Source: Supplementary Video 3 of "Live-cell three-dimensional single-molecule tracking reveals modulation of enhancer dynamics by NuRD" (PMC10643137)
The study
The authors track single molecules of the NuRD chromatin-remodelling complex in 3D in living mouse embryonic stem cells, and divide the tracks into classes of motion, to ask how the complex behaves in the nucleus.

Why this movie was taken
It is an example of raw data from one cell, cropped from a larger field, with the processed localisations and tracks overlaid. CHD4, the remodeller subunit, carries a HaloTag sparsely labelled with the red-excited dye JF549 (grey signal). A double-helix point spread function microscope is used: each fluorophore gives two puncta, their midpoint gives the x, y position and the angle between them gives depth, over a slice of about 4 µm. Different line colours mark different tracks; the yellow circles are not explained but probably mark current localisations. The cells appear to be otherwise wild type, though the caption does not say so. Exposure 20 ms; clock 0.00 to 1.98 s over 100 frames; scale bar 2 µm. The nucleus outline is not marked.

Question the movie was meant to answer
How do individual CHD4 molecules move within a cell on this timescale?

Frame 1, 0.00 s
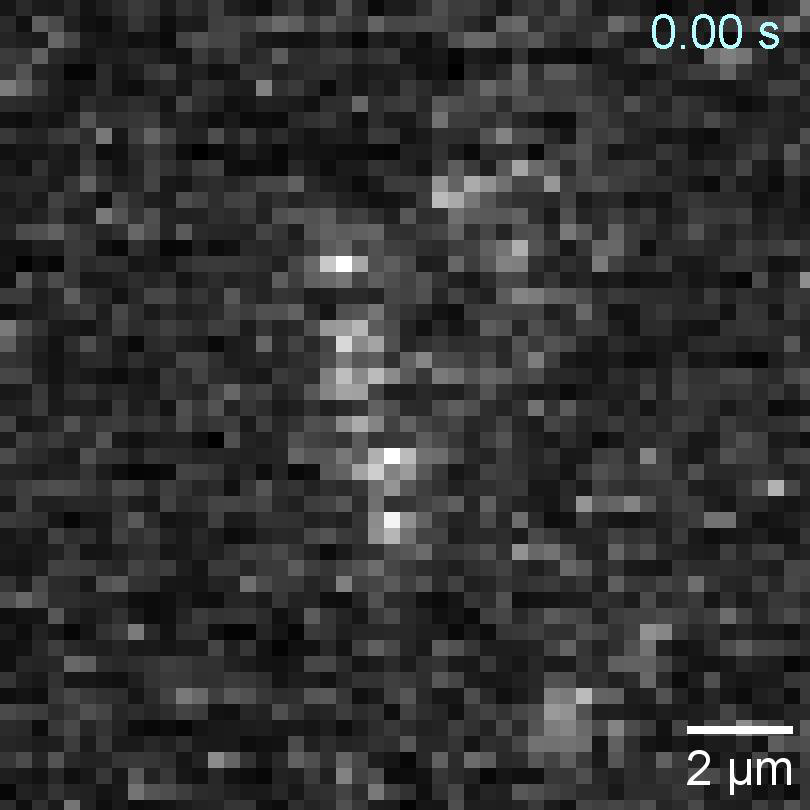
CHD4 is the ATP-dependent remodeller of NuRD, a complex that also carries histone deacetylase activity. From other work, NuRD slides nucleosomes, removes acetyl groups and tunes transcription at enhancers and promoters, which helps embryonic stem cells leave self-renewal and enter differentiation. To do this, CHD4 must alternate between diffusing through the nucleoplasm and binding chromatin, and bound molecules still move because the chromatin fibre itself jiggles and is tethered. The experiment follows single CHD4 molecules every 20 ms for about 2 s, long enough to separate fast diffusion from slow, chromatin-coupled motion, but too short to capture long residence times.

At the start, only a few CHD4 molecules are emitting, as sparse labelling intends; most CHD4 is unseen. Two sharp puncta about 1.2 µm apart, one above the other, probably represent a single molecule through the double-helix optics. Further puncta form a column above them and probably come from one or more other molecules, though their pairing is ambiguous. Signal this compact suggests molecules that moved little during the exposure, since a freely diffusing protein would smear over several hundred nanometres. The fainter, diffuse patches elsewhere could be faster or out-of-focus molecules, or background. No track is drawn yet, so binding cannot be judged.

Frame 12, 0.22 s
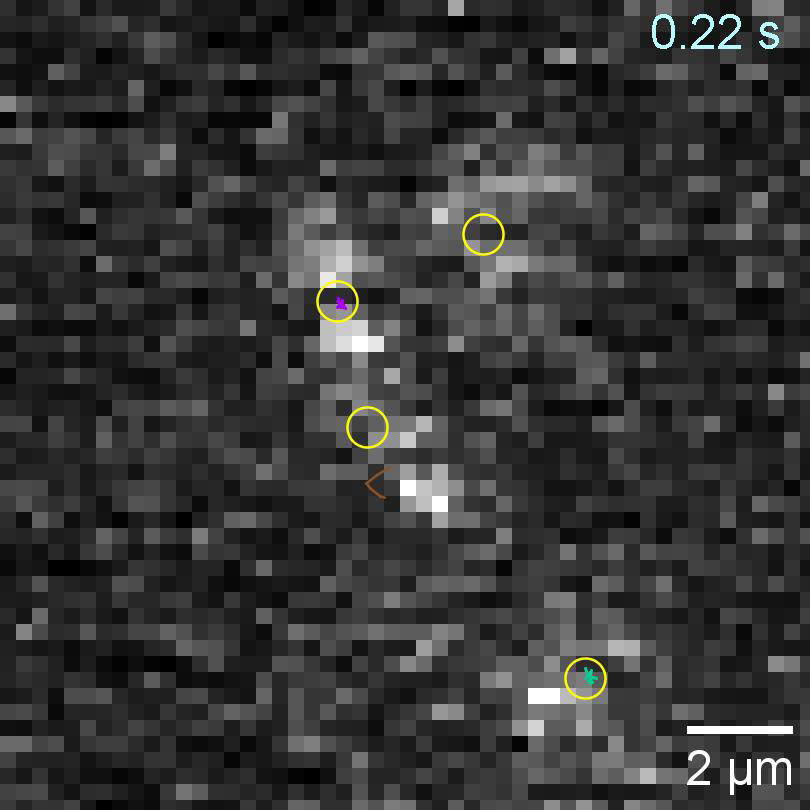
Most CHD4 molecules in this nucleus are barely moving, and one is moving somewhat more. Two stay nearly in place for about 0.2 s: the upper molecule (violet track) and the one near the lower edge (green track) each wander within only about 0.2–0.3 µm. This fits CHD4 held on chromatin and jiggling with the fibre, although much of the spread is probably localisation error, and slow or confined diffusion is also possible. The green track survives a missed localisation at 0.12 s, so the molecule did not leave.

Between them, another molecule (brown track), which began as the sharp central pair, takes steps of about 0.1–0.3 µm and ends roughly 0.6 µm from its start before its track stops growing after 0.12 s. That is more than the confined molecules move, as expected for unbound or briefly interacting CHD4, but its puncta lie close to those of the violet molecule, so mispairing could supply part of it. The end of the track need not mean unbinding, because nearby signal persists.

At upper right, localisations are few and unlinked, yet the puncta recur in the same places from frame to frame. This suggests slow CHD4, probably two overlapping molecules that detection mostly misses, rather than fast molecules.

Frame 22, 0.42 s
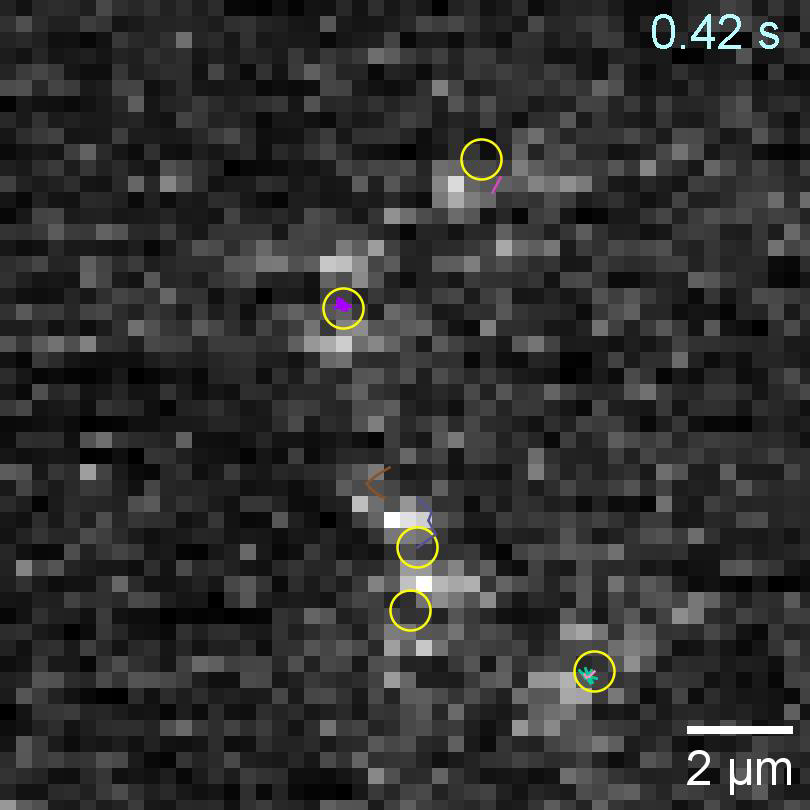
Two CHD4 molecules remain confined, while another moves visibly through the nucleus. The upper molecule (violet track) still wanders within about 0.3 µm after roughly 0.4 s, and its typical displacement over 0.2 s is no larger than over one frame, about 0.12 µm. That strengthens the chromatin-bound reading, with most of the wander probably localisation error, though very slow or tightly confined diffusion is not excluded. The lower molecule (green track) goes unlocalised from 0.28 to 0.32 s and at 0.40 s, yet its two puncta persist at the same angle, so it apparently stays put at the same depth. The new pink track on the same spot is therefore probably the same molecule, and track length would understate how long it stays.

Near the end of the brown track, a mobile molecule (slate-blue track) is followed from 0.30 s and, after a first unchanged position, shifts about 0.9 µm in 0.1 s, probably by diffusion between binding events. So short a path cannot show directed transport. It may be the brown-track molecule re-detected. At 0.42 s, two localisations here seem to share a punctum, so one may be a mispairing. The upper-right signal yields only a brief magenta track, too short to classify by itself, but its puncta have not moved.

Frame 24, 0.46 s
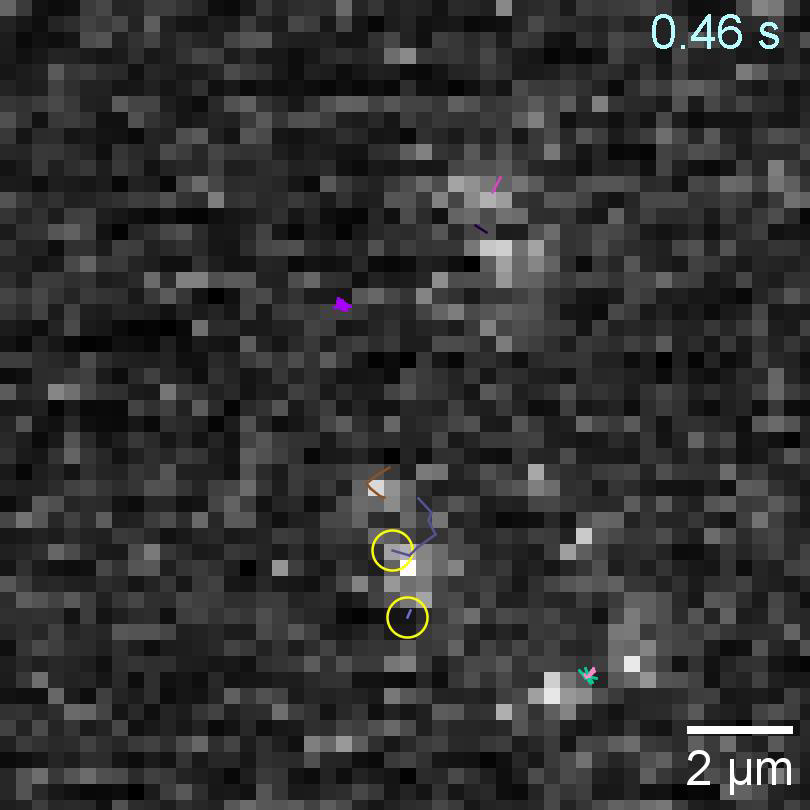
The upper confined CHD4 molecule (violet track) is lost in a single step. Its paired puncta are at full brightness at 0.42 s and at background by 0.44 s; the last localisation, drawn at 0.44 s, apparently belongs to the previous image, because the overlay runs about one frame late. It does not drift sideways beforehand, and the angle of its pair changes little before the loss, so it shows no gradual move out of the focal slice. Loss of a whole signal within 20 ms is probably JF549 bleaching or blinking, though a rapid unbinding and escape could look similar, so it gives no residence time.

The lower confined molecule apparently remains: its puncta still straddle the green and pink tracks despite having no current localisation. This again fits stable association with chromatin.

The mobile molecule (slate-blue track) takes steps of roughly 0.2 and 0.3 µm and bends to one side, consistent with a random walk rather than transport. A neighbouring short track still seems to share its bright punctum, so the two may not be separate molecules.

At upper right, a brief new track moves about 0.25 µm at most. It lies within about 0.3 µm of localisations at 0.22 and 0.30 s, which favours a slow molecule with position error over a diffusive step.

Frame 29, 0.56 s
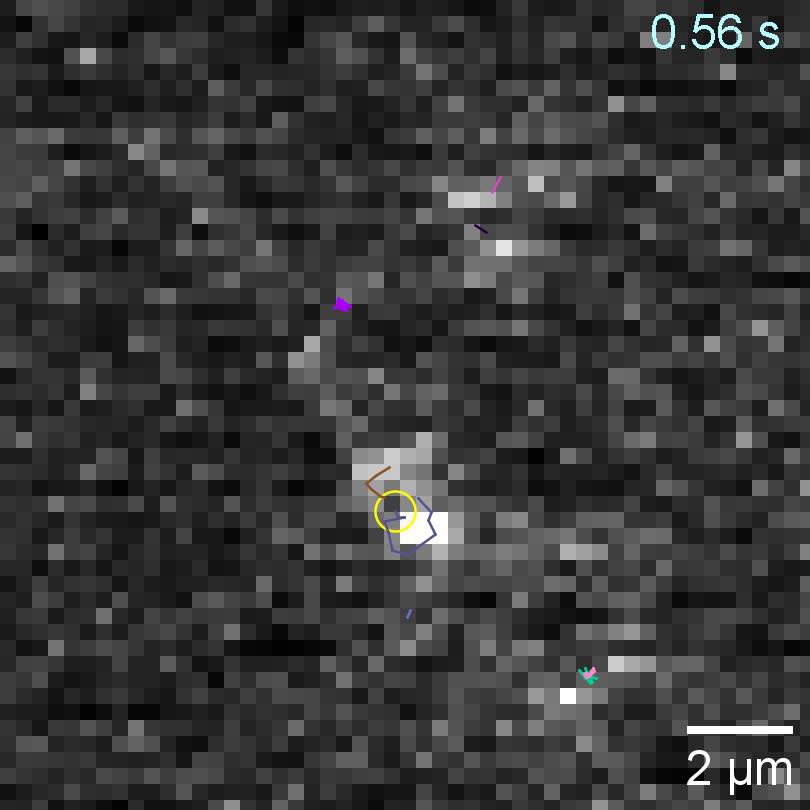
The mobile CHD4 molecule (slate-blue track) turns back and appears to slow. After steps of about 0.4, 0.2 and 0.4 µm, its last two are only about 0.1 µm, leaving it about 0.5 µm from where the track began. Doubling back within roughly a micrometre argues against transport and fits diffusion in crowded nucleoplasm, perhaps with a brief chromatin encounter. Two short steps could also be chance and do not show binding. The lower punctum brightens strongly by 0.56 s, so a second molecule may overlap and pull the measured position.

The lower CHD4 molecule is localised again on the green and pink tracks from 0.48 to 0.52 s, confirming that it had not left. Weak puncta still flank the site at 0.56 s, so it has probably stayed put for most of the movie so far, supporting chromatin association.

The upper confined molecule (violet track) does not return within about 0.1 s, making a very short blink less likely, while bleaching or departure remain possible.

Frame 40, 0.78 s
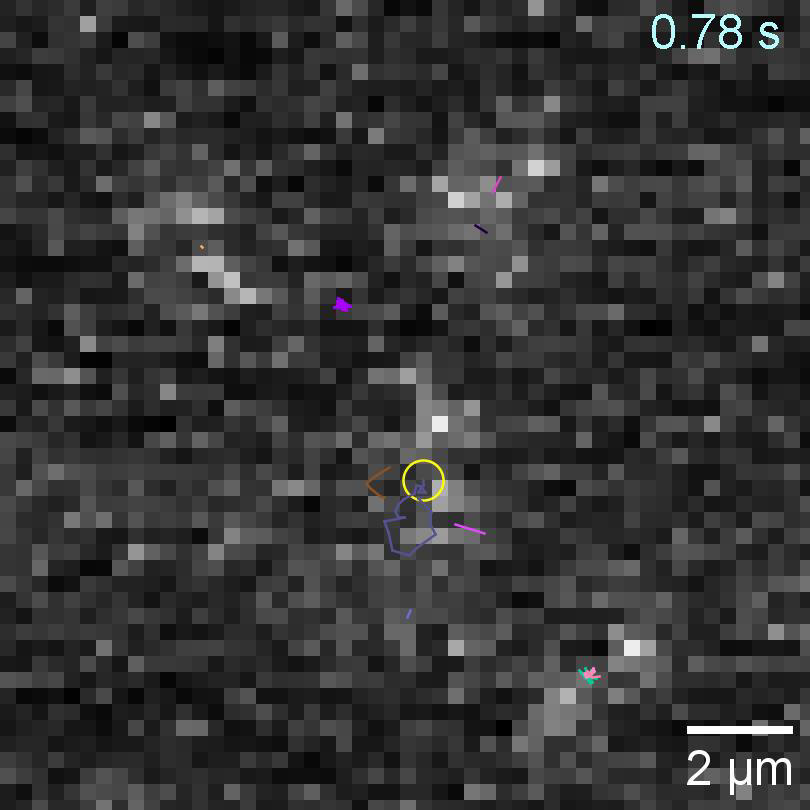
The mobile CHD4 molecule (slate-blue track) seems to change behaviour. It shifts about 0.6 µm between 0.56 and 0.64 s, then stays within roughly 0.2 µm until 0.78 s, as tightly as the steady molecules, and the tilt of its pair barely changes, so its depth is steady too. This strengthens the hint of slowing and fits a diffusing molecule that engages chromatin. Trapping in a crowded pocket or a swap to a neighbouring molecule remains possible: brief localisations beside it suggest overlap or mispairing, and by 0.78 s its puncta are dimmer and rearranged, leaving the last position less certain.

The lower CHD4 (green and pink tracks) is localised from 0.60 to 0.64 s and at 0.72 s, and its puncta still flank the site at 0.78 s with the same angle. Staying this long at the same depth favours chromatin association.

Another CHD4 comes into view across from the violet track: its two puncta rise together at about 0.68–0.70 s and it is localised at 0.74 and 0.76 s on one spot, too briefly to classify. A dye recovering from a dark state or a molecule arriving and stopping would both look like this.

At upper right, CHD4 is localised at 0.58 and 0.72 s on the same spot as before, and its puncta have not shifted. A slow molecule that detection mostly misses remains the best reading.

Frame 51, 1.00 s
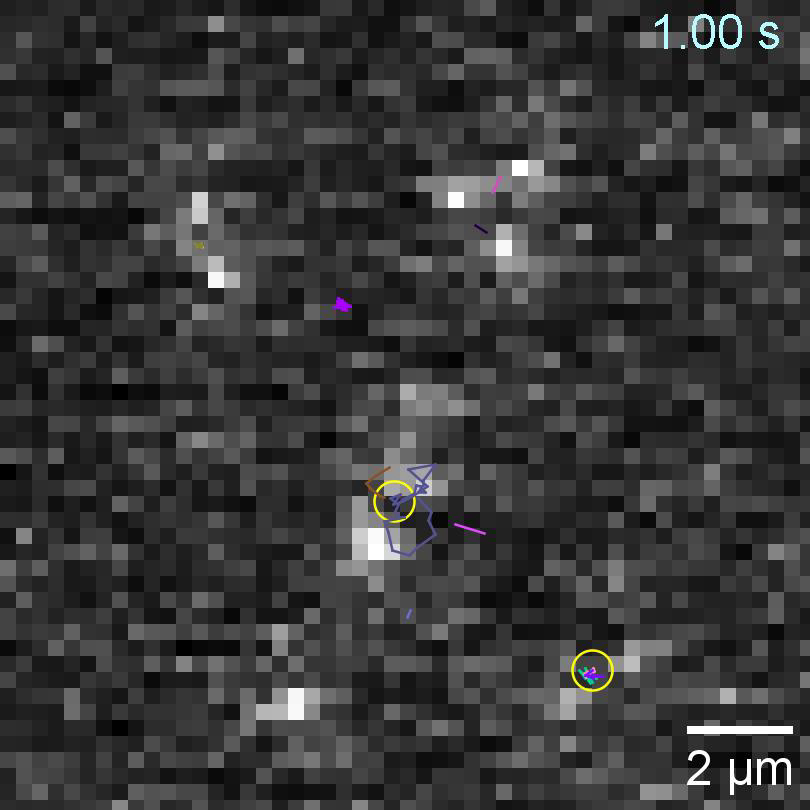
The mobile CHD4 molecule (slate-blue track) again alternates between moving and lingering, and this time it also changes depth. It leaves its earlier pause in an excursion of roughly 0.5 µm, doubles back by 0.86 s, shifts about 0.5–0.6 µm to one side by 0.92 s, then stays within about 0.2 µm to 1.00 s. Over the same move the tilt of its pair swings by about 45°, probably near 1 µm in depth if a half-turn spans the slice, while the lower molecule's pair keeps its angle. The excursion is therefore probably three-dimensional, as expected for diffusion between brief chromatin encounters, although a switch between two overlapping molecules at different depths could also produce it.

The lower CHD4 gains a third track (purple) on the green and pink site. After almost a second there, stable chromatin association is the strongest reading.

The CHD4 across from the violet track is localised again at 0.84 s and from 0.90 to 0.94 s on nearly the same spot. After about 0.2 s it can be called confined.

At upper right, a localisation at 0.88 s falls on the old spot, and three puncta at 1.00 s have plausible midpoints on the two old short tracks. They have held these positions since the start, so two overlapping, slow CHD4 molecules are likely.

On the opposite lower side, a new pair of puncta starts to emit at 0.98 s.

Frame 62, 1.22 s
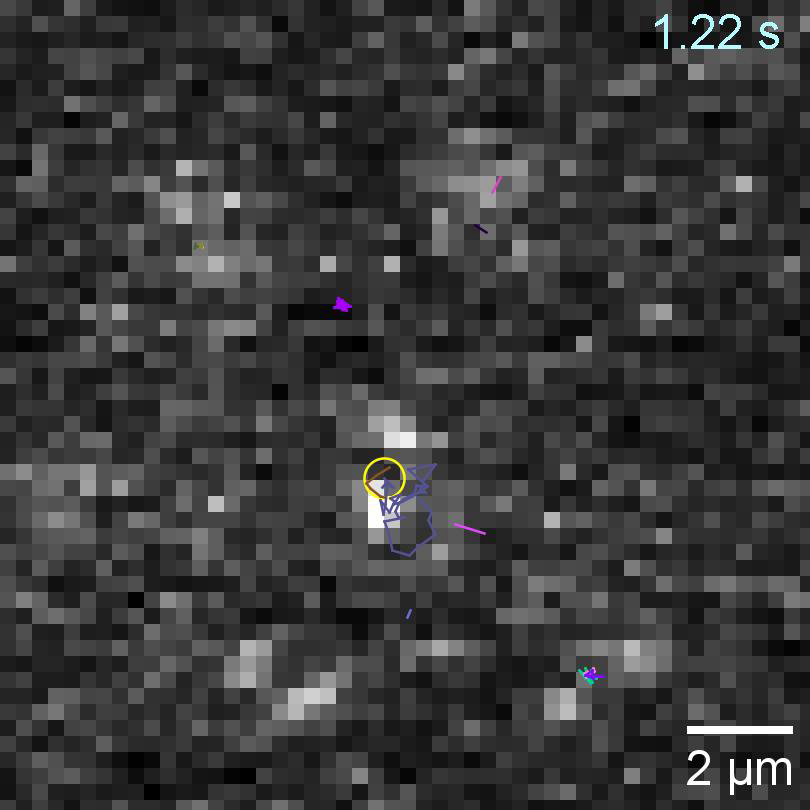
The mobile CHD4 molecule (slate-blue track) now lingers at two neighbouring positions rather than wandering evenly. It stays within about 0.3 µm until 1.08 s, is unlocalised once, then stays within about 0.2 µm from 1.12 to 1.22 s, roughly 0.4 µm from the first position. Its pair keeps the same tilt until about 1.18 s, so this move was mostly sideways. A short hop between two nearby contacts would fit, as would motion within one confined pocket or position error from overlapping puncta. It now overlaps the old brown track, which makes it more plausible that both tracks follow one molecule.

The CHD4 across from the violet track is localised repeatedly up to 1.20 s within about 0.2 µm. Almost 0.5 s on one spot strengthens the chromatin-bound reading.

The lower CHD4 is localised until 1.16 s, and its puncta still flank the site at an unchanged angle, so it has not left.

On the opposite lower side, the pair that appeared at 0.98 s persists. It is localised only once, at 1.12 s, but its puncta keep the same midpoint to 1.22 s, suggesting a slow molecule that detection mostly misses.

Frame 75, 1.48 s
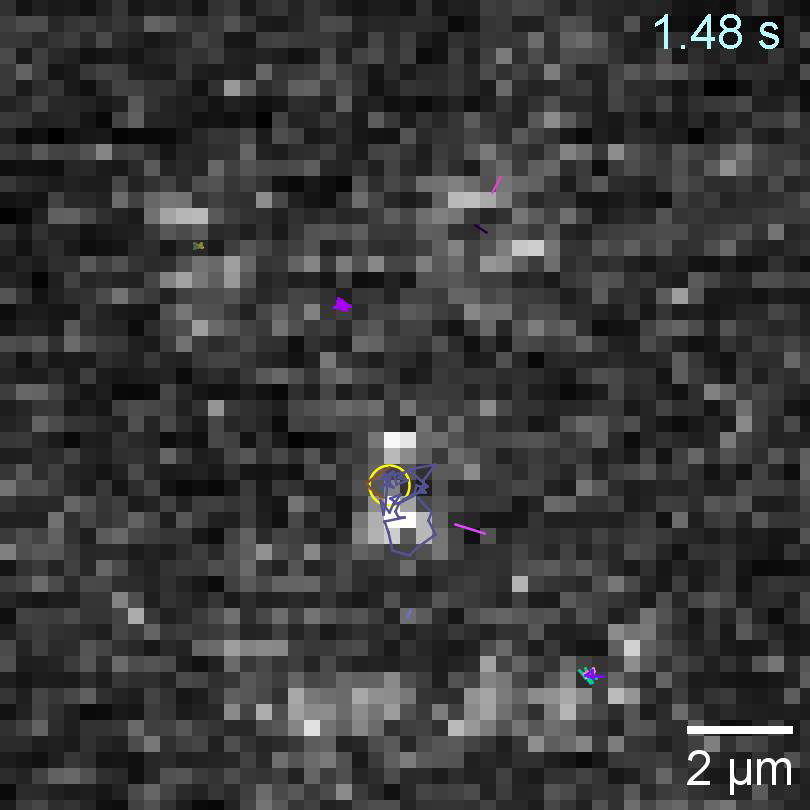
The mobile CHD4 molecule (slate-blue track) stays local but has not clearly settled. From 1.22 to 1.48 s it keeps within about 0.5 by 0.3 µm, moving to one side around 1.34–1.40 s and back again. This is looser than its pause at 0.64–0.78 s and wider than the steady molecules. Around 1.20–1.26 s its pair also tilts by roughly 40°, probably almost 1 µm in depth, before becoming more nearly vertical. Confined diffusion or a run of short, weak chromatin contacts fits better than one stable binding event, though an overlapping neighbour could account for part of the change.

The lower CHD4 is localised again at 1.28 and 1.30 s on its original site, with its pair at the same angle. The CHD4 across from the violet track also remains, localised between 1.32 and 1.46 s; a second localisation about 1.2 µm away at 1.36 s is probably a mispairing.

On the opposite lower side, CHD4 is localised at 1.32 and 1.46 s on the spot used at 1.12 s, supporting a slow molecule; the displaced localisation at 1.40 s need not be real movement. The diffuse signal at 1.48 s is probably a new emitter between it and the lower CHD4.

Well to the side of the mobile molecule, two patches about 2.6 µm apart hold still from about 1.2 s and vanish together after 1.46 s. They are too far apart for an ordinary pair and may come from CHD4 near the limit of the focal slice.

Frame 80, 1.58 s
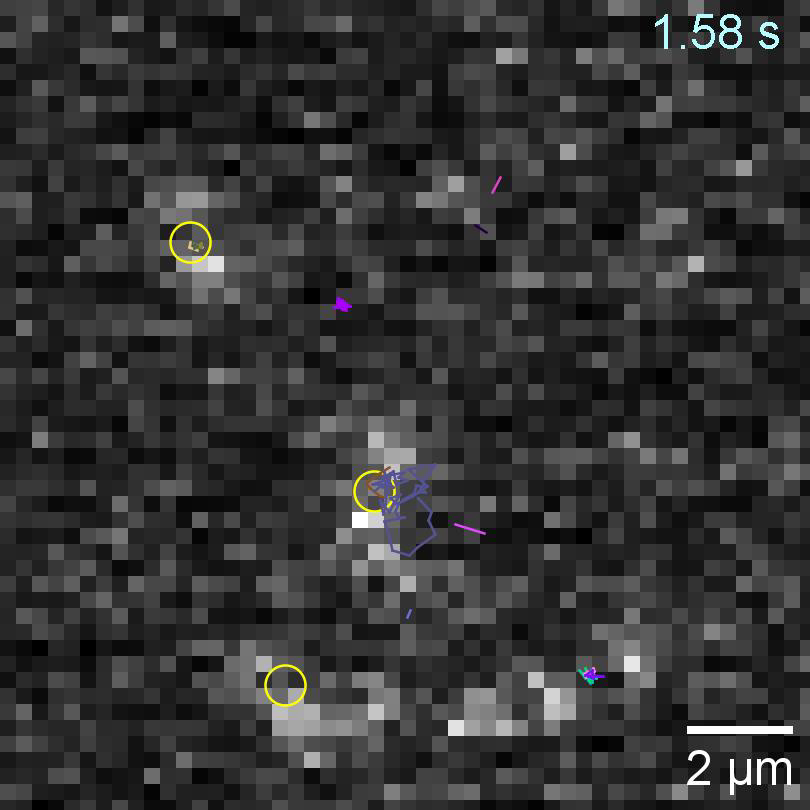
Several CHD4 molecules stay where they were, and the formerly mobile one remains local. It is localised in every frame within about 0.3 by 0.2 µm and takes no long steps, but it lies slightly to one side of its earlier position, so since 1.22 s it has covered about 0.7 by 0.4 µm. Its pair also keeps turning slowly, a small change in depth that the steady molecules do not show. Loose engagement or diffusion in a confined pocket fits this better than firm binding, although its signal is noisy.

The lower CHD4 (green, pink and purple tracks) is localised at 1.50 and 1.54 s on its original site, making it the strongest case for stable association. The CHD4 across from the violet track returns from 1.54 to 1.58 s on a new short track within about 0.2 µm of its old position, so it has probably stayed there for over 0.8 s.

On the opposite lower side, signal is localised again at 1.58 s on the same spot, and the newer emitter between it and the lower CHD4 persists. At upper right, one punctum weakens after 1.52 s and is near background by 1.58 s, while others dim less. This suggests that one of two overlapping CHD4 molecules was lost after about 1.5 s in place, perhaps by bleaching or blinking, rather than both fading.

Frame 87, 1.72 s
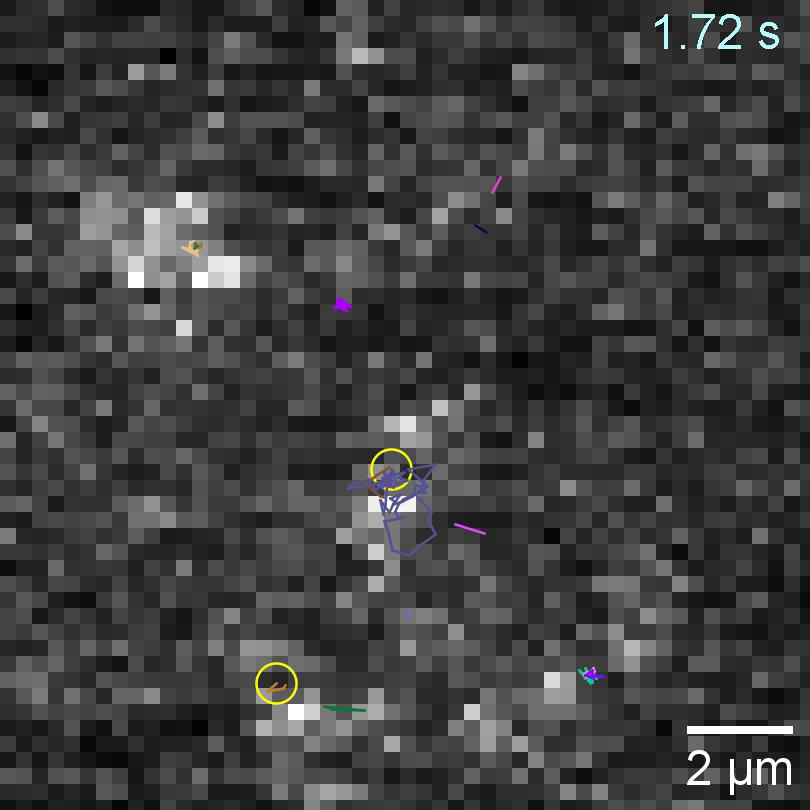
The mobile CHD4 molecule (slate-blue track) makes its widest local excursion since about 1 s. After staying near its pause site until 1.62 s, it steps about 0.4 µm outward by 1.64 s, returns in two similar steps by 1.70 s, and spans roughly 0.8 by 0.4 µm by 1.72 s. Its pair keeps the same tilt meanwhile, so the excursion is mostly sideways. Weak binding, release and recapture nearby, or diffusion in a confined pocket would fit, although overlapping or dim puncta could displace its measured position.

The lower CHD4 is localised at 1.60, 1.62 and 1.70 s on its original site, still the steadiest molecule. The CHD4 across from the violet track is localised until 1.66 s with little displacement. At 1.72 s a bright patch of several puncta surrounds it, probably because another molecule entered or started emitting there.

On the opposite lower side, a new orange track stays within about 0.3 µm, supporting slow CHD4. Its dark-green neighbour spans 0.8 µm but may share a punctum, so mispairing is plausible.

